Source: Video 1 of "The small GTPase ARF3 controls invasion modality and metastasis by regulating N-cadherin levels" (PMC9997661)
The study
The authors deplete ARF GTPases, their regulators (GEFs, GAPs) and known interactors one by one with shRNAs in PC3 cells, a metastatic human prostate cancer line, and film the cells in 3D culture for several days to test what these proteins do in collective cell behaviour.

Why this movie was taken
It shows the control condition of the screen. Cells were transduced with a lentivirus carrying a non-targeting (scramble, Scr) shRNA and membrane-targeted mVenus. They were plated as a suspension of single cells on a thin coat of extracellular matrix (growth-factor-reduced Matrigel) in medium with 2% Matrigel. Single panel, phase contrast, greyscale; the mVenus fluorescence is not shown here (it is in a companion movie), so transduced and non-transduced cells cannot be told apart. IncuCyte, 10x objective, one image per hour for 96 h; in the methods, imaging starts about 4 h after plating. No clock or scale bar is visible in the frames supplied; pixel size not given.

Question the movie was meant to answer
How do control PC3 cells behave in 3D matrix over four days, in shape, size, movement and arrangement, and how alike are they?

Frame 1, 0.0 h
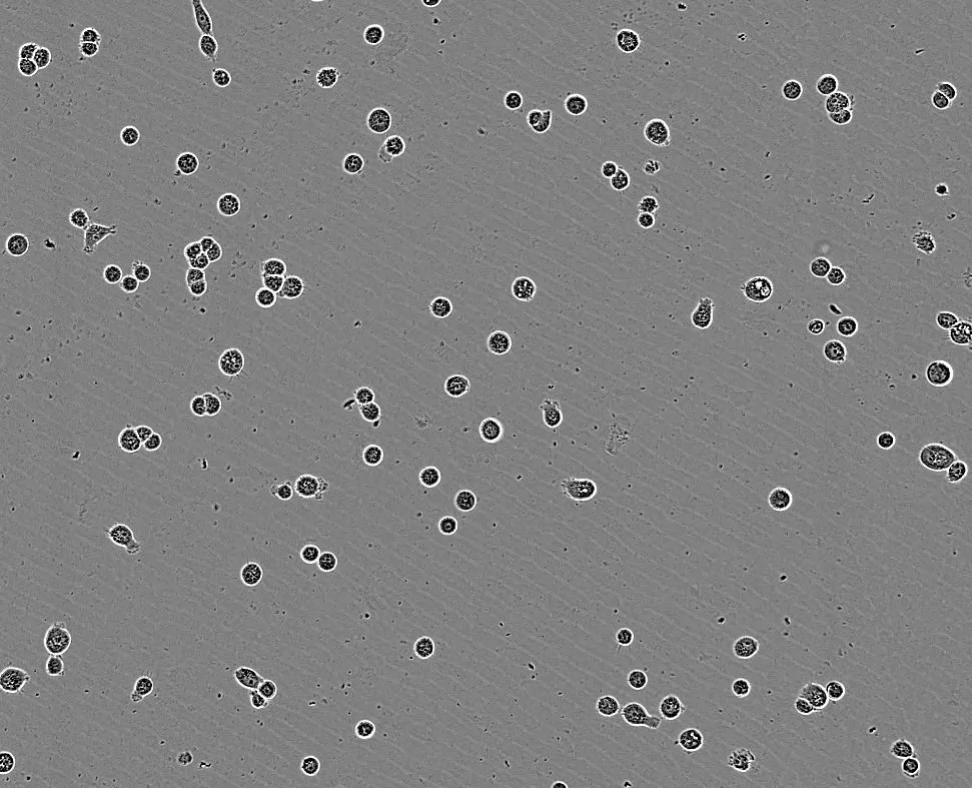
These are PC3 cells, a line from a human prostate cancer bone metastasis, lying on thin Matrigel, a laminin- and collagen IV-rich basement-membrane gel, with dilute Matrigel in the medium above. In such cultures, integrins bind matrix, actin drives protrusion and actomyosin keeps cells contracted. Neighbours hold together mainly through N-cadherin, but only weakly, because PC3 cells lack α-catenin, the usual link from cadherin to actin (PMC3554680). A single cell may therefore round up and divide into a compact acinus, or spread and extend invasive protrusions. ARF GTPases, switched on by GEFs and off by GAPs, regulate membrane traffic and can influence integrin recycling, actin and adhesion. The scramble shRNA should leave them intact, so this population sets the baseline for the screen.

About 4 h after plating, most cells are still in the rounded state left by detachment: smooth, refractile spheres, mostly isolated. Adhesion has begun unevenly. Several cells push a ruffled or blebbing protrusion from one side, and one near a small group has already flattened into a triangle. Pairs and clusters of up to about six cells probably reflect incomplete dissociation or chance settling with early adhesion; there has been little time for division. Cell diameter varies markedly, perhaps through cell-cycle stage or ploidy, so the starting population is already heterogeneous. A few ragged, granular cells may be dying or blebbing; one frame cannot tell.

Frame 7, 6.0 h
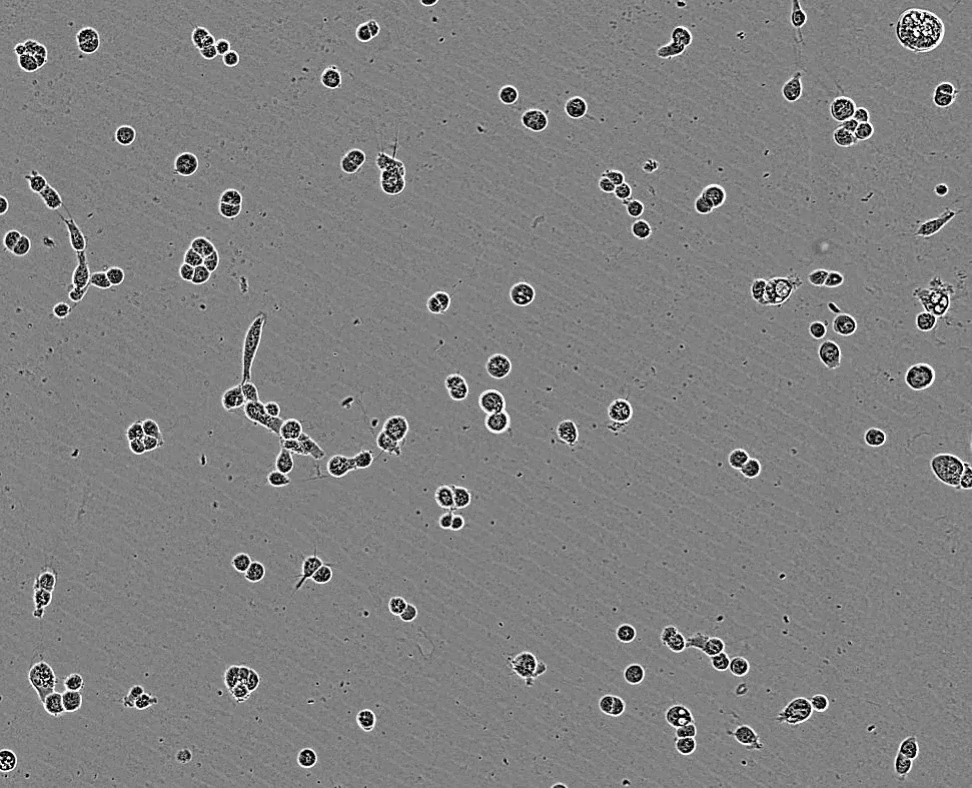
The population is splitting into two behaviours: some cells become motile and link into chains, while others stay rounded and proliferate. Polarised cells crawl several diameters within hours, probably by actin-driven protrusion on integrin–laminin contacts. One four-cell group loosens within an hour, and its members separate and then regroup with neighbours. By 4 h a cell there has stretched into a spindle, and by 6 h it ends a branching chain, so early contacts are reversible. The chain probably holds through cadherins, perhaps with the spindle pulling; growth alone could not build it this fast, since the cells visibly converge.

Elsewhere, isolated spheres become tight doublets in place within an hour, with no approaching partner, which fits division. The grape-like six-cell group stays put and compacts into a rosette, suggesting that contractility and adhesion are flattening its cell–cell interfaces. Many spheres barely move, so these controls are already diverging. A giant, granular sphere arriving at the edge may be polyploid or a fused or swollen cell.

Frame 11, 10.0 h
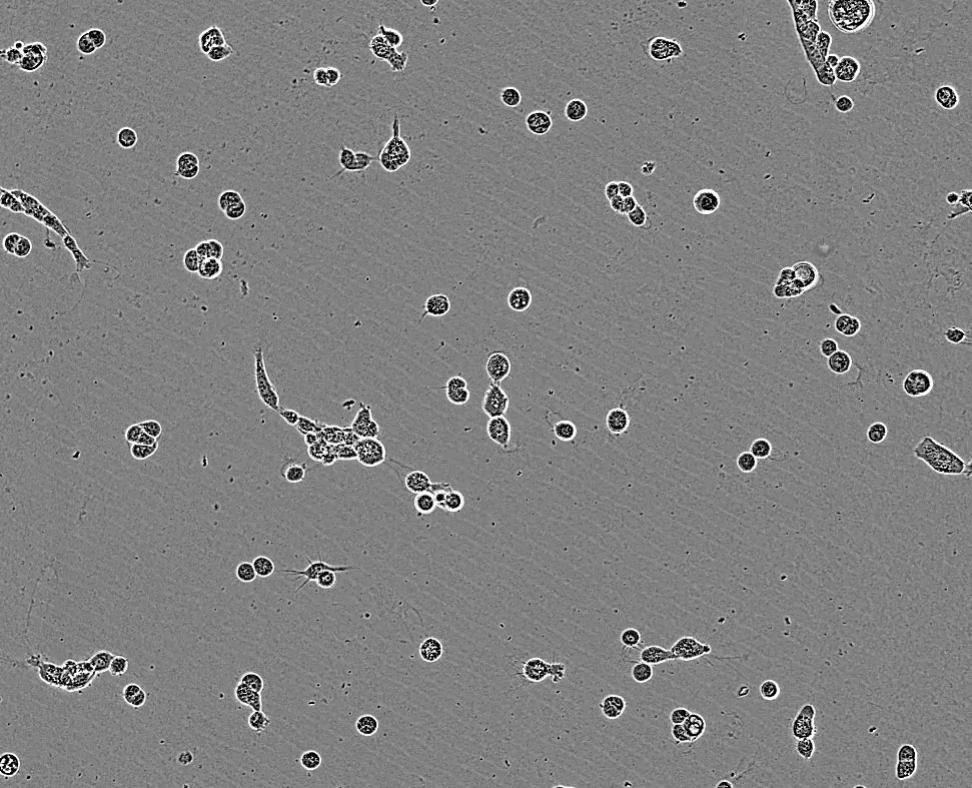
Motile cells are now consolidating their loose chains into cords and compact groups, while most isolated spheres still hold position. The central chain first recruits a neighbouring group, then shortens into a dense cluster with the spindle still at one end; a few cells detach by 10 h. Two other groups become smooth-edged cords, at the left and upper margins. Over four hours this is mainly convergence, probably cadherin adhesion plus actomyosin contraction. Contacts stay fluid: one five-cell row clumps, lines up again and re-clumps. Near the right edge, a vacuolated cell crawls away, leaving a trail on the matrix, probably retraction fibres and membrane remnants.

Several doublets become single round outlines, one within an hour, but they keep the size gained on doubling. One sphere's projected area jumped by about 30% when it became two in the first hour, and at 10 h, as a nearly smooth pair, it is still about 40% above the starting cell. Its partners have therefore probably flattened together or stacked, not undone a division. Other isolated spheres become pairs in place by 8 h with no partner approaching, so division already runs beside aggregation, although nuclei are unseen.

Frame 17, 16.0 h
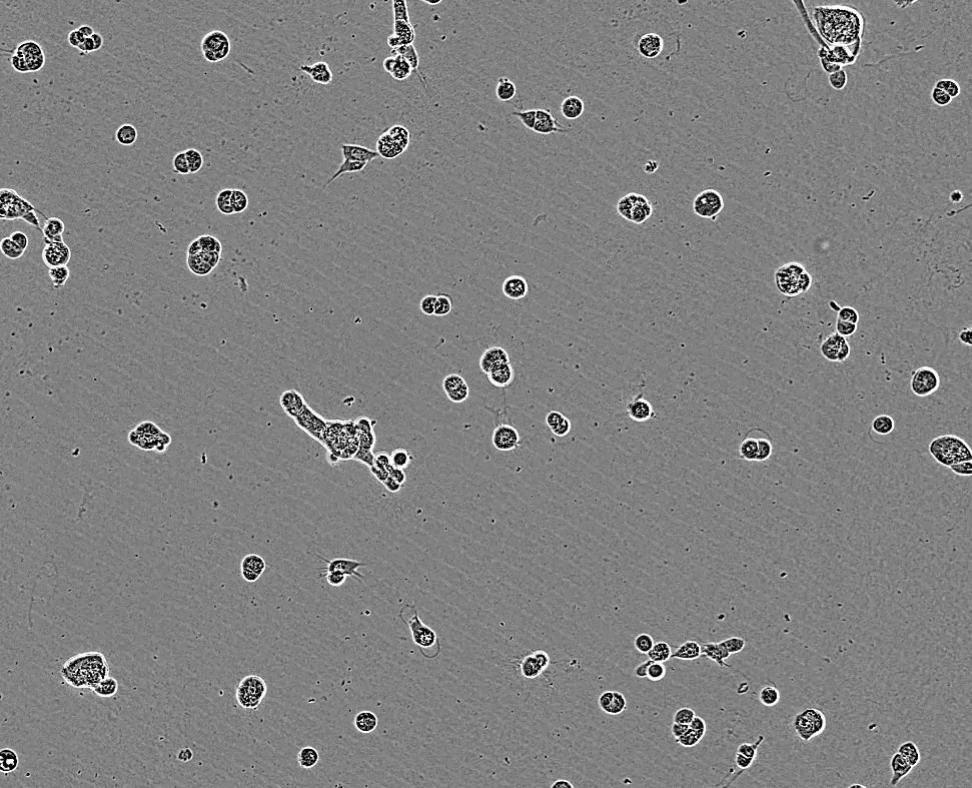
Contraction and sorting now dominate: most multicellular groups pull in and round up, although a few come apart. The central chain shows this best. By 11 h only a thin thread links it to a small neighbouring group; by 14 h cells bridge the gap, and by 16 h both ends have drawn inward. That order suggests a protrusion or tether became a true cell–cell contact along which the cells then pulled. Several loose groups become near-round clusters, and the lower-left cord contracts into a compact, still lobed mass. Against this, the left-edge cord splits, and in a three-cell column the middle cell joins one neighbour and leaves the other, with fine strands, probably retraction fibres, between them.

Individual cells also switch state. One sphere becomes a spindle within an hour, then rounds up the next, and a long-still round pair near the upper margin starts spreading, so my early split into motile and round cells was too fixed. The stationary pairs keep turning and smoothing into one outline, yet their area does not fall back to that of one cell: a pair born near 8 h stays 15–30% larger than its parent sphere. Growth by division is therefore probable, and the smooth outlines reflect tight packing.

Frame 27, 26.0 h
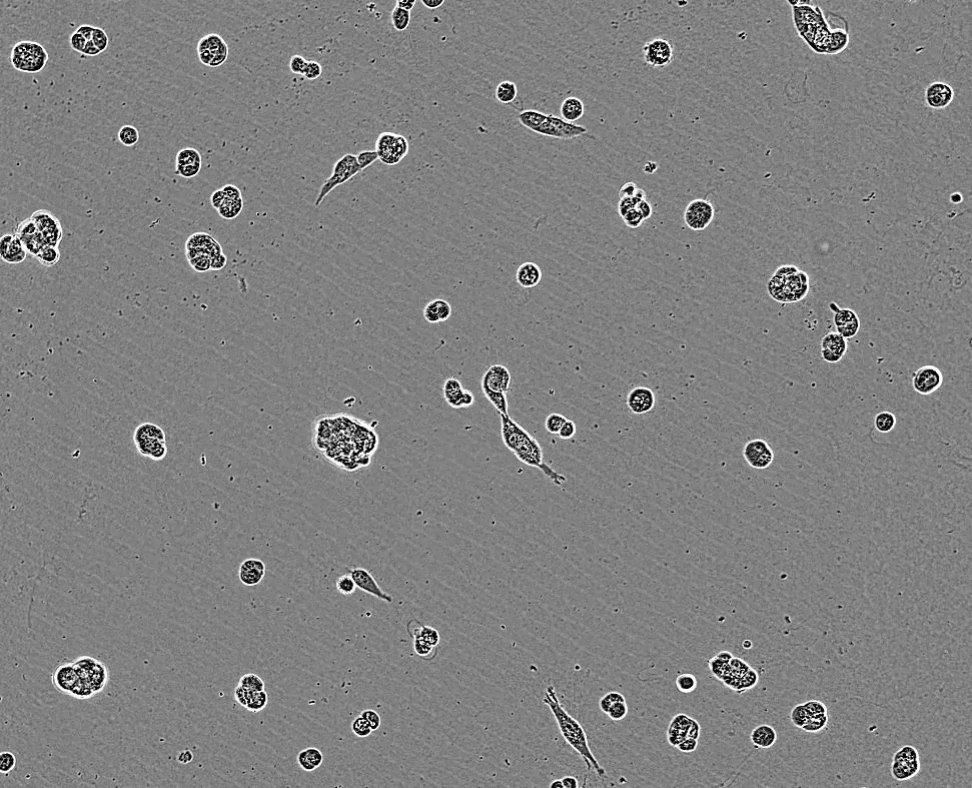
Cohesion is now overtaking dispersal: the larger groups behave like viscous droplets, losing their long axis fast and then rounding slowly. The central chain shortens into a rod by 19 h, then takes until 26 h to become a near-round mass, as expected if cadherin adhesion and cortical actomyosin minimise free surface while cells slowly exchange neighbours. The split I reported in the left-edge cord did not last: its pieces join, part, touch again by 21 h and merge by 24 h. The lower-right chain also breaks before its cells regroup into a compact cluster.

Some cells remain invasive in shape. One protrusion-bearing pair becomes a long spindle by 21 h, shortens at 23 h and extends again, and two central groups link, separate and relink, so spreading is reversible.

One stationary doublet turns, smooths over, then shows about four lobes without visible recruitment. Division is plausible, strengthening the case for growth, though a nuclear marker is needed.

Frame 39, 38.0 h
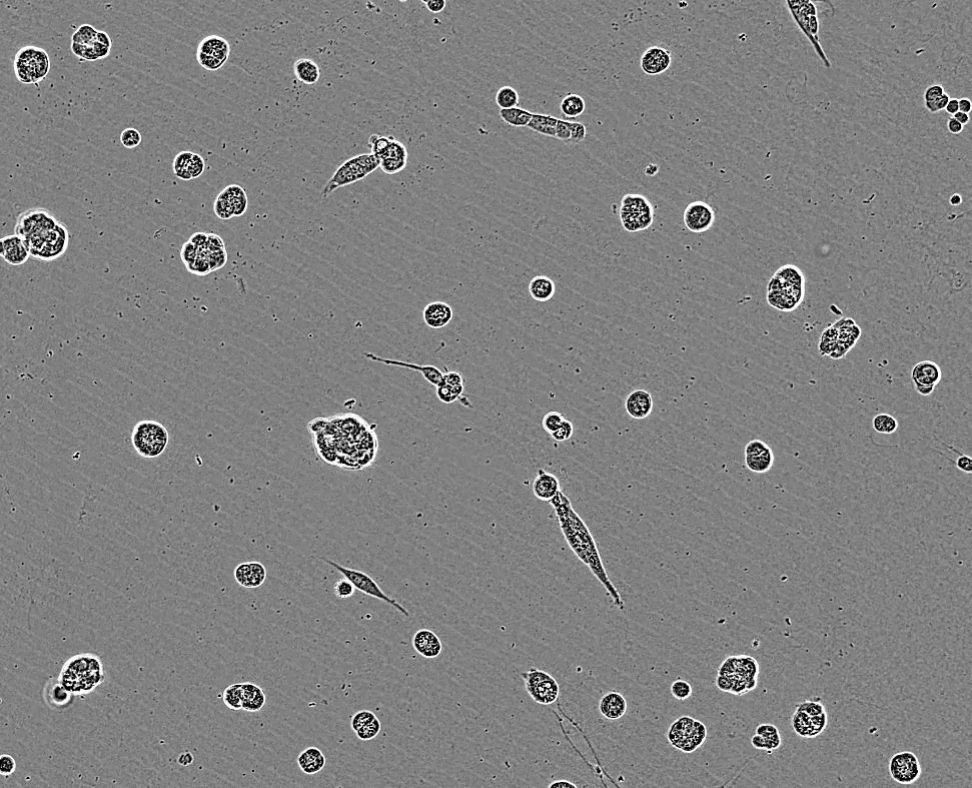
Cohesion still rounds most groups, but a minority of matrix-attached cells keeps switching to an invasive form. The clearest switch is in a small round group near the large central mass. It puts out a thin process by 32–34 h, the process lengthens, and by 38 h a cell body has stretched out along it while the others stay round. Protrusion before body movement suggests actin-driven exploration, integrin anchorage, then traction.

The spindles link, break and relink, and several round up briefly around 30 h before stretching again. That could be mitotic rounding or simple contraction. The upper one re-extends as a row of about four segments, which favours division.

Stationary groups also loosen and reseal: one at left opens into lobes at 28–30 h and is smooth by 38 h, so many round outlines are probably compacted multicellular groups. The lower-left mass instead pushes out a round, raised cell at 28 h, which stays beside it. Near the right edge, another group scatters into several small round bodies by 38 h; loosening, abnormal division or fragmentation could explain this.

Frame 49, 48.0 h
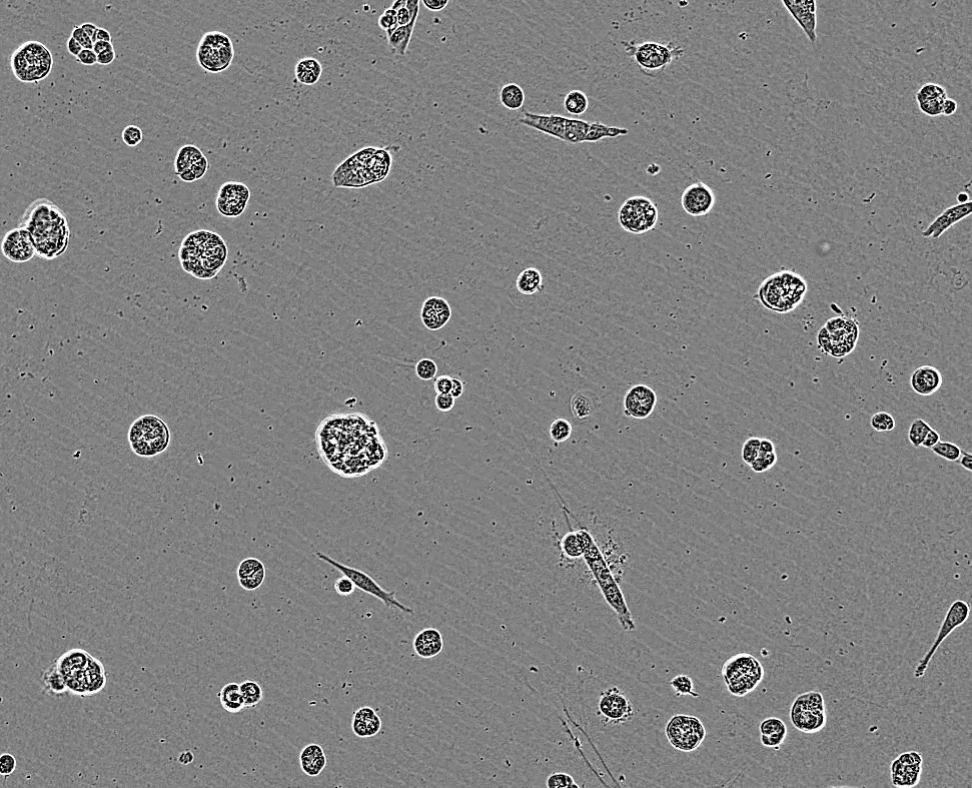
Protrusion, rounding and death now run side by side, while the large central mass smooths further. The scout cell I described breaks from its group by 40 h, shortens and rounds up beside it by 45 h, leaving a thin fibre. Its invasion was therefore reversible, probably through loss of front adhesion and actomyosin recoil.

Cell damage begins in the long central strand, whose middle erupts into granules and blebs between 38 and 39 h. Much of this material is shed onto the matrix and stays there while the strand shifts along its axis, so a member probably died or blebbed violently without breaking the strand. The first clear death comes in a nearby doublet: one partner breaks up by 43 h and is a pale, swollen ghost by 45 h, as expected when a ruptured membrane lets cytoplasm leak out; its neighbour survives.

Near the lower edge, cells leave along paired tracks, return by 45 h and leave again, so retraction fibres or remodelled matrix may guide them. The scattered right-edge group recompacts within hours, so loosening now fits better than the fragmentation I considered. Near the upper margin, a long-round cell or small group bristles from about 43–45 h and is spreading by 48 h.

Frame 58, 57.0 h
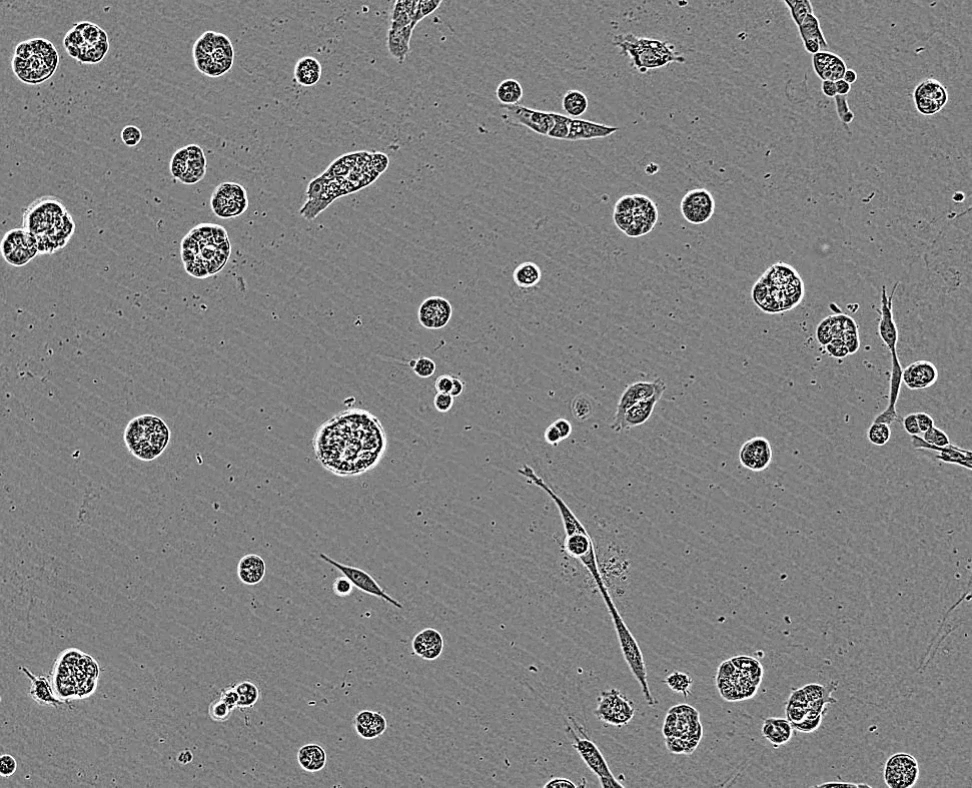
Invasion is re-emerging from cells that had been round for days, while neighbouring groups keep compacting. The clearest switch is a smooth round group right of centre: it holds until about 50 h, tapers by 52 h, and by 57 h lies flat as a two- or three-cell body with fibrous ends. A whole group can therefore leave the rounded state, probably as integrin adhesion and actin protrusion begin to outweigh cortical tension.

The central strand stays compact to 52 h, then re-extends past its attached round cell, in line with its old fibre. By 57 h a thin bridge joins its two bodies, suggesting traction in opposite directions. Near the right edge, a crawling cell leaves a trail and reaches round neighbours, becoming a two-bodied strand; division or recruitment could explain that.

Meanwhile the loose upper-left cluster compacts, and the large central mass bulges at 51 h then rounds again. Cells have also returned along the lower tracks, supporting guidance.

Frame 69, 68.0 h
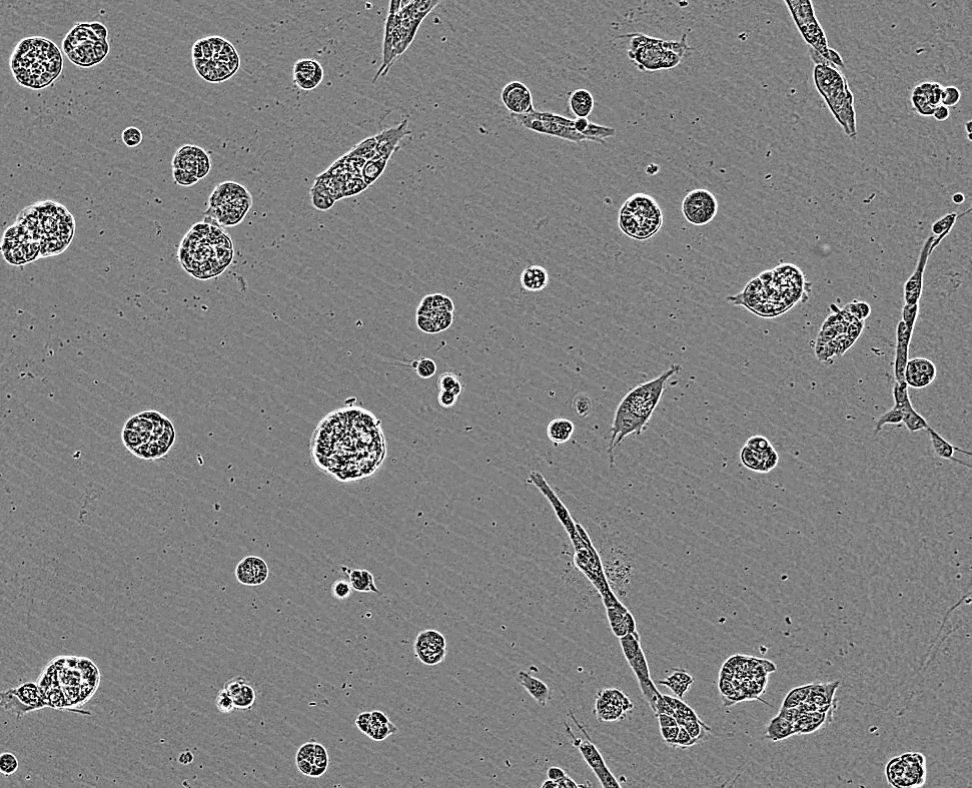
Motile chains are now wiring round groups together, and some compact groups are turning invasive as multicellular units. The central strand touches a round group at its lower tip by 59–61 h and stays attached. Its thin bridge then fills into a continuous file of cells by 68 h as the attached round cell merges into the outline; inward migration, perhaps with division, would do this while the ends keep pulling. The right-edge strand similarly joins a neighbouring chain by 61–62 h, so recruitment contributes there.

A smooth group on the right grows a pointed front by 61–62 h and bears spikes at both ends by 68 h, yet stays cohesive, suggesting actin protrusion from a few edge cells without loss of junctions. Its lower-right counterpart arises when two touching groups fuse into one outline by 63–65 h. The touching left-edge groups likewise widen their neck and nearly share one outline, like coalescing droplets.

Several isolated round groups enlarge without visible recruitment, and one small sphere becomes about four-lobed, strengthening the case for proliferation. The area covered by cells across the field grows by about a fifth, from both growth and spreading. One long-lived spindle collapses between 66 and 68 h; retraction or mitotic rounding could explain that.

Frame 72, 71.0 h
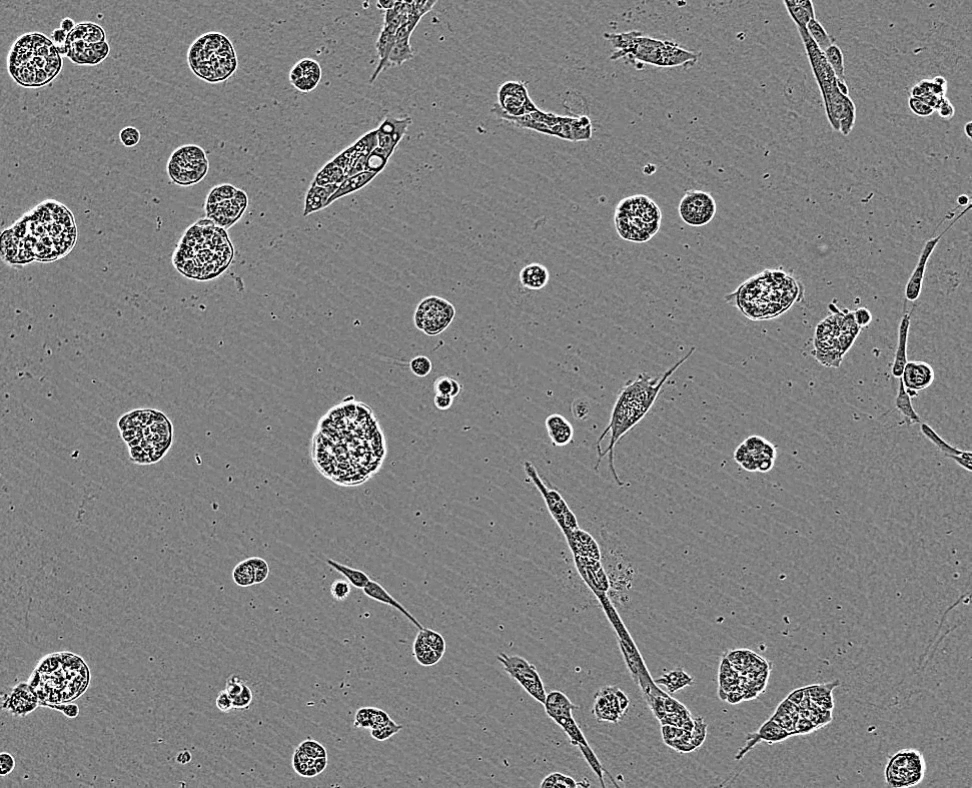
Motile chains are remodelling within hours, making new contacts while losing others. The collapsed spindle shows the sequence best: it re-extends in place by 69 h, its leading process reaches the same stationary round group that it had approached before the collapse by 70 h, and by 71 h it is a two-bodied strand still attached there. Rounding, then two bodies three hours later, fits mitosis, though an unresolved second cell remains possible. The regained contact shows that a cell can recover its earlier path after rounding. Near the lower edge, a lone cell and a strand likewise join by 69 h.

Conversely, the right-edge chain thins at 69 h and separates into spindles by 71 h, as if traction exceeded junction strength. The central strand holds, but its lower shaft narrows as cells bunch toward both ends.

The spiked right-hand group largely retracts, while its lower-right neighbour extends a tapered front. The left-edge groups re-form a deep notch at 70 h, so I overstated their steady coalescence. A round cell long perched on the upper chain leaves its place by 71 h as the chain's tip thickens there, so it has probably flattened into the file.

